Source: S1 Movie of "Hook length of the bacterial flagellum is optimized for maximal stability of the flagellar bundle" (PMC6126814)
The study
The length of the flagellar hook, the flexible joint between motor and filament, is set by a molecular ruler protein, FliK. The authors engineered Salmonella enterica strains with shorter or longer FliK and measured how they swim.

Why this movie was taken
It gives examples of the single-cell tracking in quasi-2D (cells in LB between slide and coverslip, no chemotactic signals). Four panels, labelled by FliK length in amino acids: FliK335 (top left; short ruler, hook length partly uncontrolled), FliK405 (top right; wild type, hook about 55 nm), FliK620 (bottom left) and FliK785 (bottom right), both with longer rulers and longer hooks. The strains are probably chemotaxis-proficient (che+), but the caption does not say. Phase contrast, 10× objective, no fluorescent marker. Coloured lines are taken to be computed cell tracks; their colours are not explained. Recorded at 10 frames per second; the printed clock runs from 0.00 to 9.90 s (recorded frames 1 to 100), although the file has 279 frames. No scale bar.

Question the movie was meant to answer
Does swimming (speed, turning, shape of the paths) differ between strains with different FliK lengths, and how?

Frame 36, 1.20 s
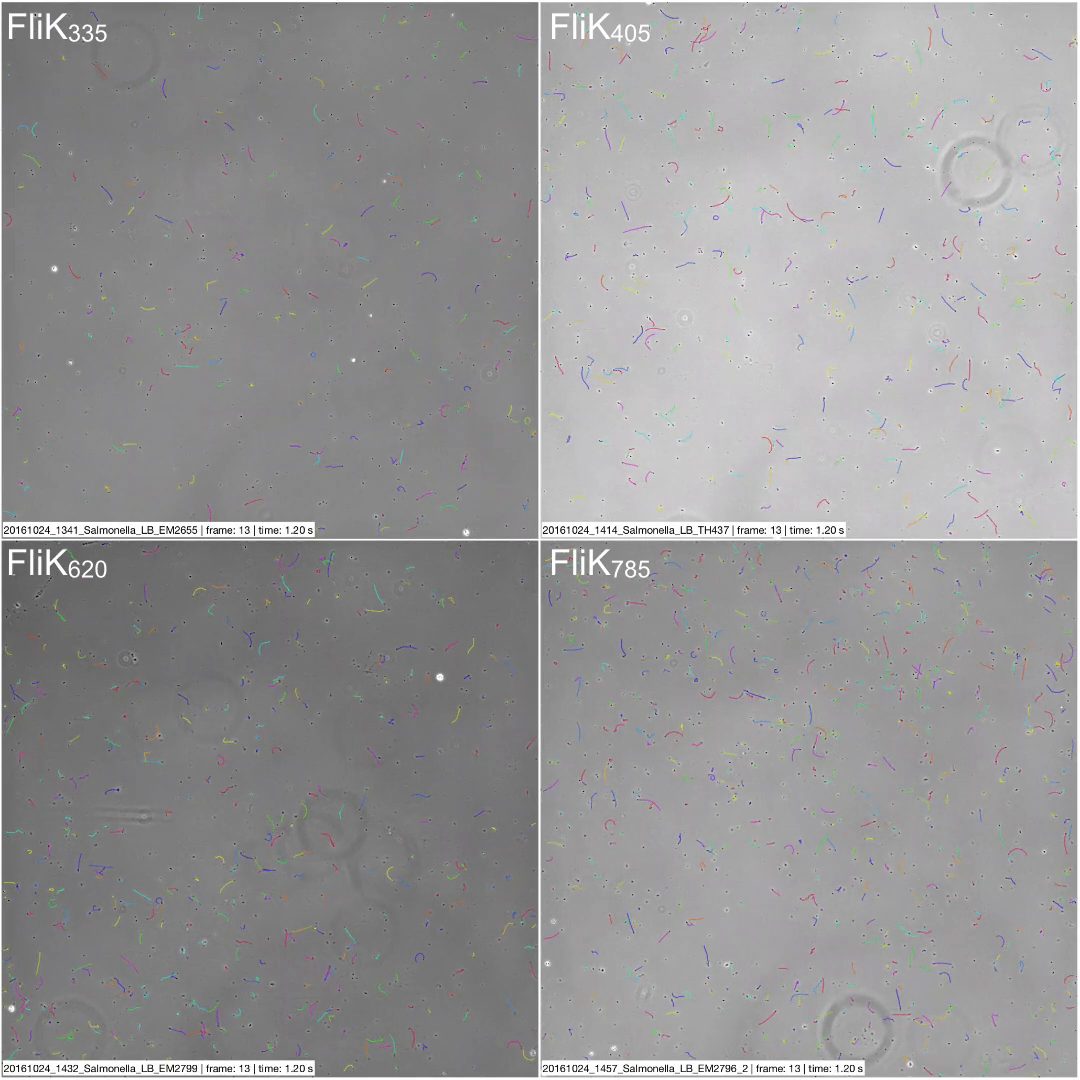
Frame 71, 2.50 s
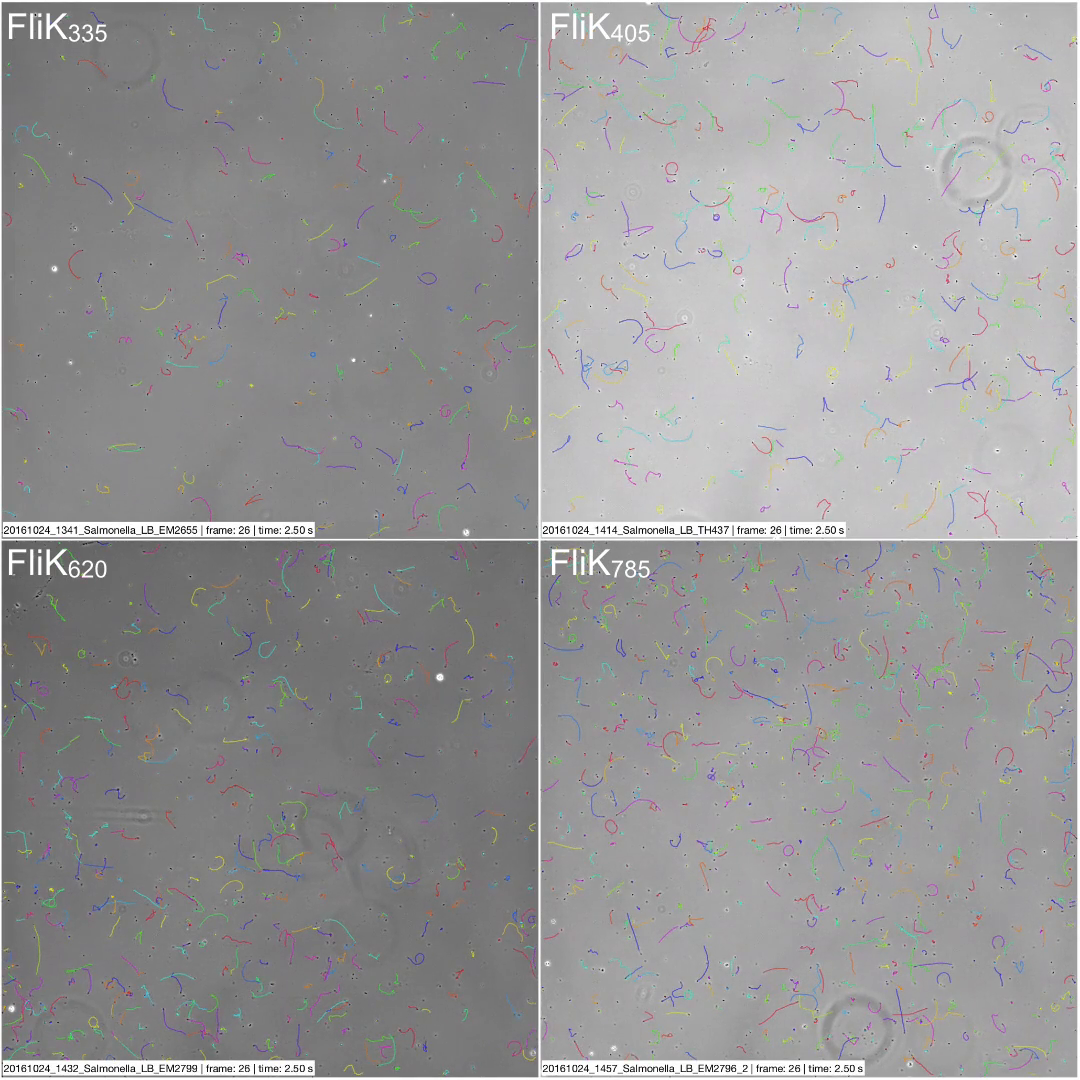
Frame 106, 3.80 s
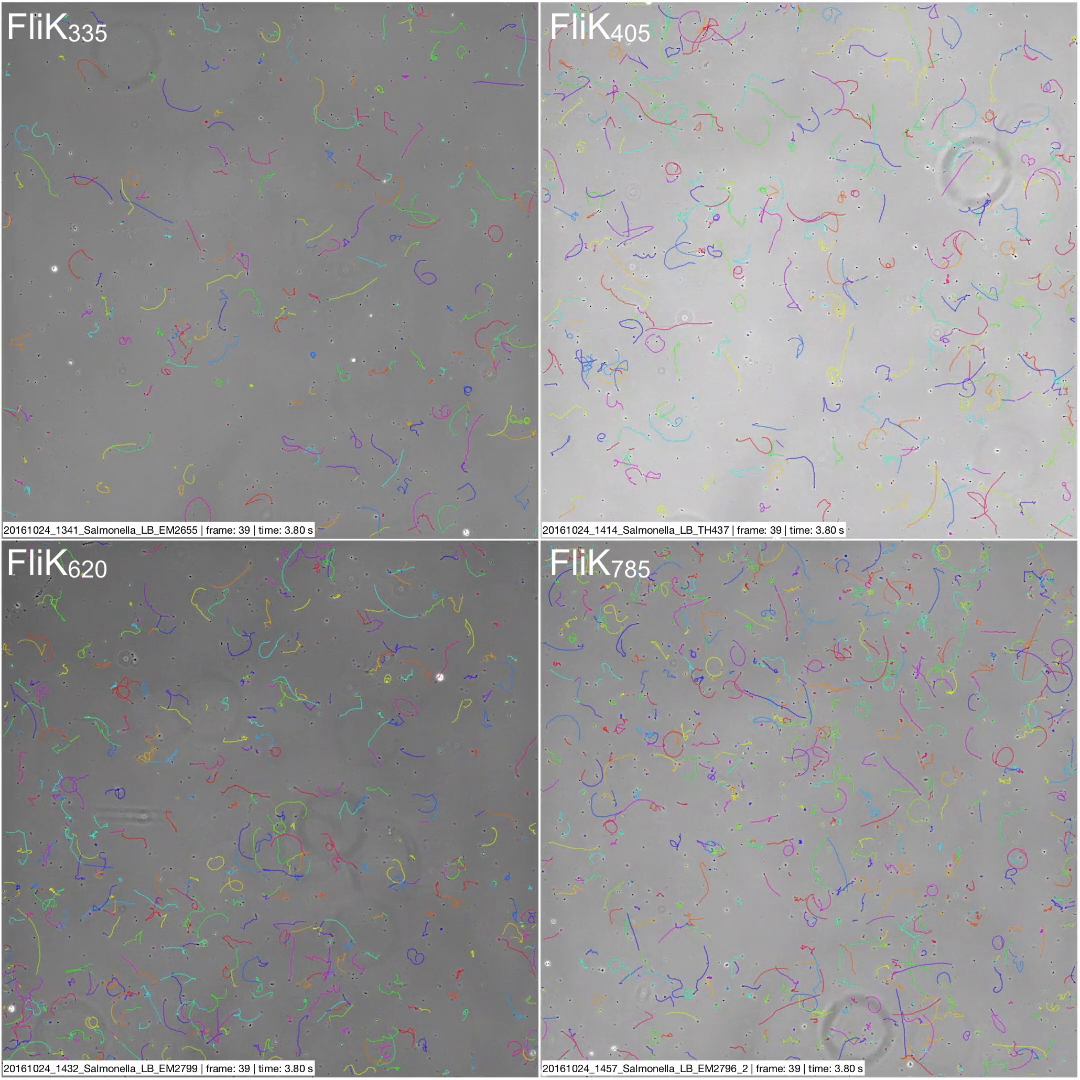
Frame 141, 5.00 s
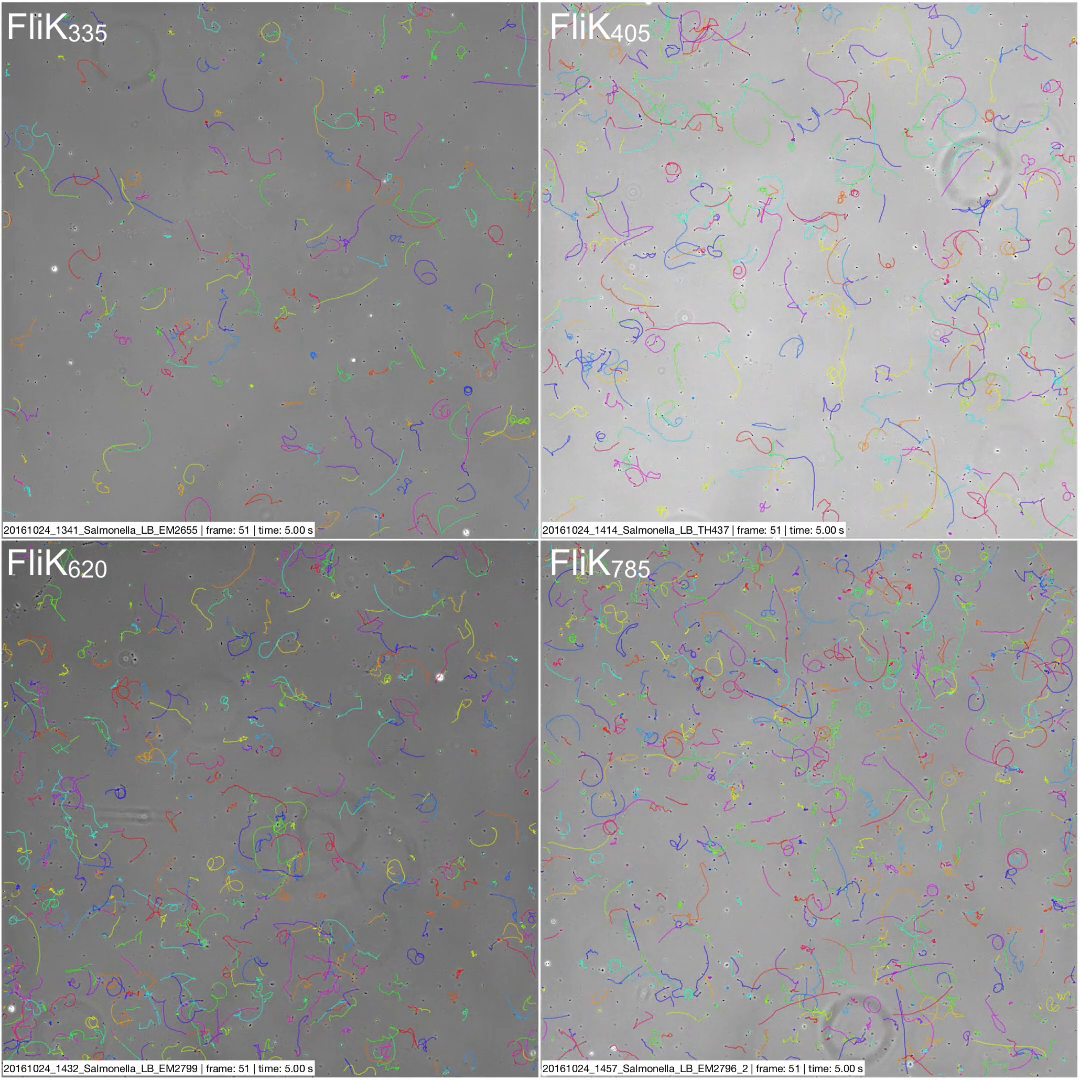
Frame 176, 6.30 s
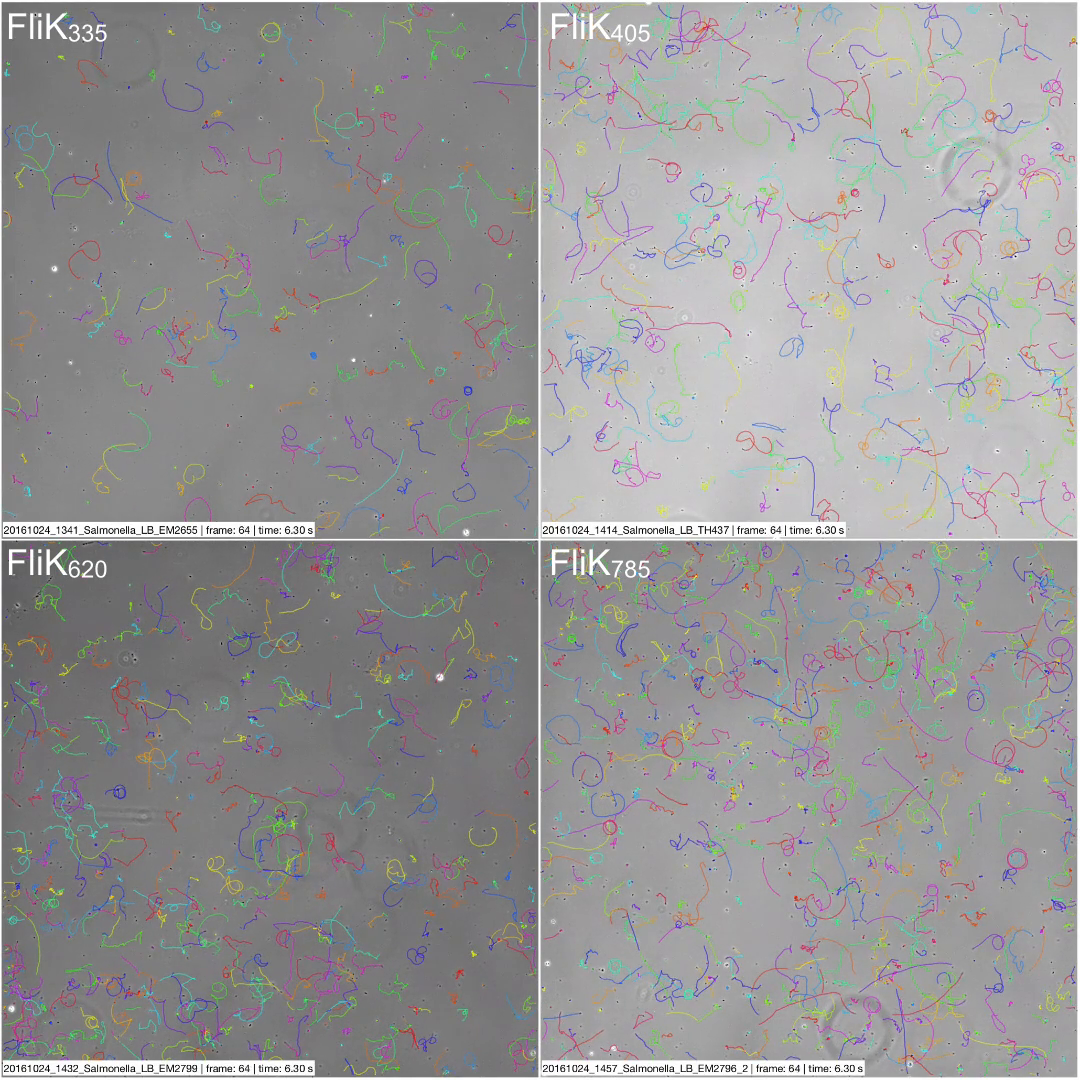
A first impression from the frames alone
A long-ruler cell reverses twice along its own arc, then circles smoothly for seconds. Seen: the cell makes hairpins near 1.3 and 4.1 s, returns almost along its own path each time, then carries the arc into a nearly complete ring without a clear kink. Established: a run-and-tumble swimmer normally sets off on a new heading, whereas retracing implies reversed thrust with little body reorientation. Inference: all motors may have switched together with the bundle intact, or the bundle may have re-formed at the opposite pole, and a long compliant hook might make that easier. It is one cell, so any link to hook length is a guess.

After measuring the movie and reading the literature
Back-tracking swimmer with long hooks looks ordinary
One long-hooked Salmonella cell does turn back along its curved path twice and then swims most of a ring, but cells with normal-length hooks in the same movie turn back about as often (40 turns against 36), so no effect of long hooks is shown and the cause of its turns cannot be seen.

What is seen: in the FliK785 panel one dark dot leads one blue line, turns sharply at 1.0-1.3 s, climbs an arc, turns again at 3.8-4.2 s, comes back just inside that arc and carries on round most of a ring. No second cell appears at either hairpin and neighbouring dots do not move with it. Its speed is 32-37 um/s (scale inferred). The retrace is loose: about 10 um aside, on arcs of 52 and 38 um radius.

What is untested: the cause. Filaments and body direction are not resolved, and no cheY-mutant movie is available.

The hook link was tested within the movie. By one rule, wild type made 40 sharp retracing turns (32 of 451 tracks) and FliK785 36 (34 of 549). The rate ratio is 0.84 (95% 0.51-1.39), and per sharp turn 36 of 267 against 40 of 374 (p=0.32). So there is no sign of a FliK785 excess, though a modest one is not excluded. Wild-type shuttling is plain to the eye.

Three results go against a simple reading. First, short-ruler FliK335 retraces more per sharp turn than wild type (15 of 66, p=0.014, uncorrected; the rate per second is not clearly different). S2 Fig shows more one-flagellum cells in that strain, so flagella number is one possible reason, as is a hook effect there. Second, turn angles rise towards 180 degrees in wild type, FliK335 and FliK620, so some turns may be true reversals, although the rule admits rounded U-turns. Third, the focal cell flips its turning sense at both hairpins, as reversed thrust on one wall would. Among all strains retracing turns flip sense in 18 of 60 cases against 98 of 360 other sharp turns (p=0.64). Closest retraces give 13 of 33 (p=0.16): inconclusive. Both circling senses are about equally common, so I infer that cells use both walls, which weakens this test.

The source paper reports more sudden turns with long hooks and models random reorientation on circles. In what I read it does not report retracing. The nearest opened paper, PMC7326100, describes E. coli reversals with and without motor switching, including a thin liquid layer. Broad tumble angles are known in Salmonella.

Conclusion: ordinary large-angle turning is the best account (about 75%); reversed thrust in this one cell remains possible (about 18%); ease of reversal through a long hook is not supported (about 5%). What remains new is only the counts in four strains, from one field each and an imperfect detector.

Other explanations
(1) Reversed thrust in this cell, from all motors switching or from a cell with one or two flagella; about 18%. For: turning sense flips at 2 of 2 hairpins, speed is similar before and after (32, 37 um/s), and S2 Fig shows some cells of every strain with one or two flagella. Against: return path about 10 um aside and radius 52 v 38 um. Population test, inconclusive: retracing turns flip sense in 18 of 60 v 98 of 360 other sharp turns (p=0.64); with the tight cut-off 13 of 33 (p=0.16), FliK785 alone 5 of 10. In FliK620 an earlier rule gave 7 flips of 11, the later rule 3 of 11.

(2) Bundle re-forming at the other pole, motors unchanged (PMC7326100). On one wall the sense should be kept; 42 of 60 retracing turns keep it. Fits many cells better than this one. Untested; counted within the main explanation.

(3) Long hooks make reversal easier; about 5%. Against: FliK785/wild type 0.84 (0.51-1.39) per second; per turn 13.5% v 10.7%, p=0.32.

(4) Two cells joined in one track; about 2%. One dot, one colour and steady steps at both hairpins.

(5) Drift or flow: excluded; neighbouring dots stay put.

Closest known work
Nearest: PMC7326100 (opened). E. coli reverses with and without motor switching in swarms, and without switching in a quasi-2D layer, filaments imaged. Same: back-turning in a thin layer. Differs: E. coli, cells stopped by neighbours, normal hooks; in the quasi-2D layer the cell body usually rotated.

PMC7522084 (passages opened). E. coli ATCC10798 swims forward and backward, mean turn 150 deg, and it cites the same in a Salmonella curly mutant. Differs: curly filaments.

PMC8390861 (passages opened). Salmonella tumble angles almost uniform when swimming down a serine gradient. Differs: gradient, no hook variants.

PMC8291660 (passages opened). Tumble model with the hook's role. Differs: theory.

PMC6126814 (source). Long hooks: more tumbles and pseudo-tumbles.

Left as new: only counts of retracing turns in four hook-length strains, with no FliK785 excess.

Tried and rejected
- Single-frame dot detection was swamped by drawn lines; replaced by darker-than-before-and-after detection.
- Simple nearest-dot follow failed; global linking recovered the cell to frame 41. Automatic following of leg 3 failed.
- The first retracing rule admitted tight rings. The straight-leg rule reduced them, but rounded U-turns remain among 16 sampled wild-type events; FliK785 events under this rule were not inspected.
- Turning-sense flip as a marker of reversed thrust: no significant enrichment (18 of 60, p=0.64; tight 13 of 33, p=0.16).
- Corrected from my first draft: ordinary turns flip sense in about 26%, not 20% (80/302 and 56/220).

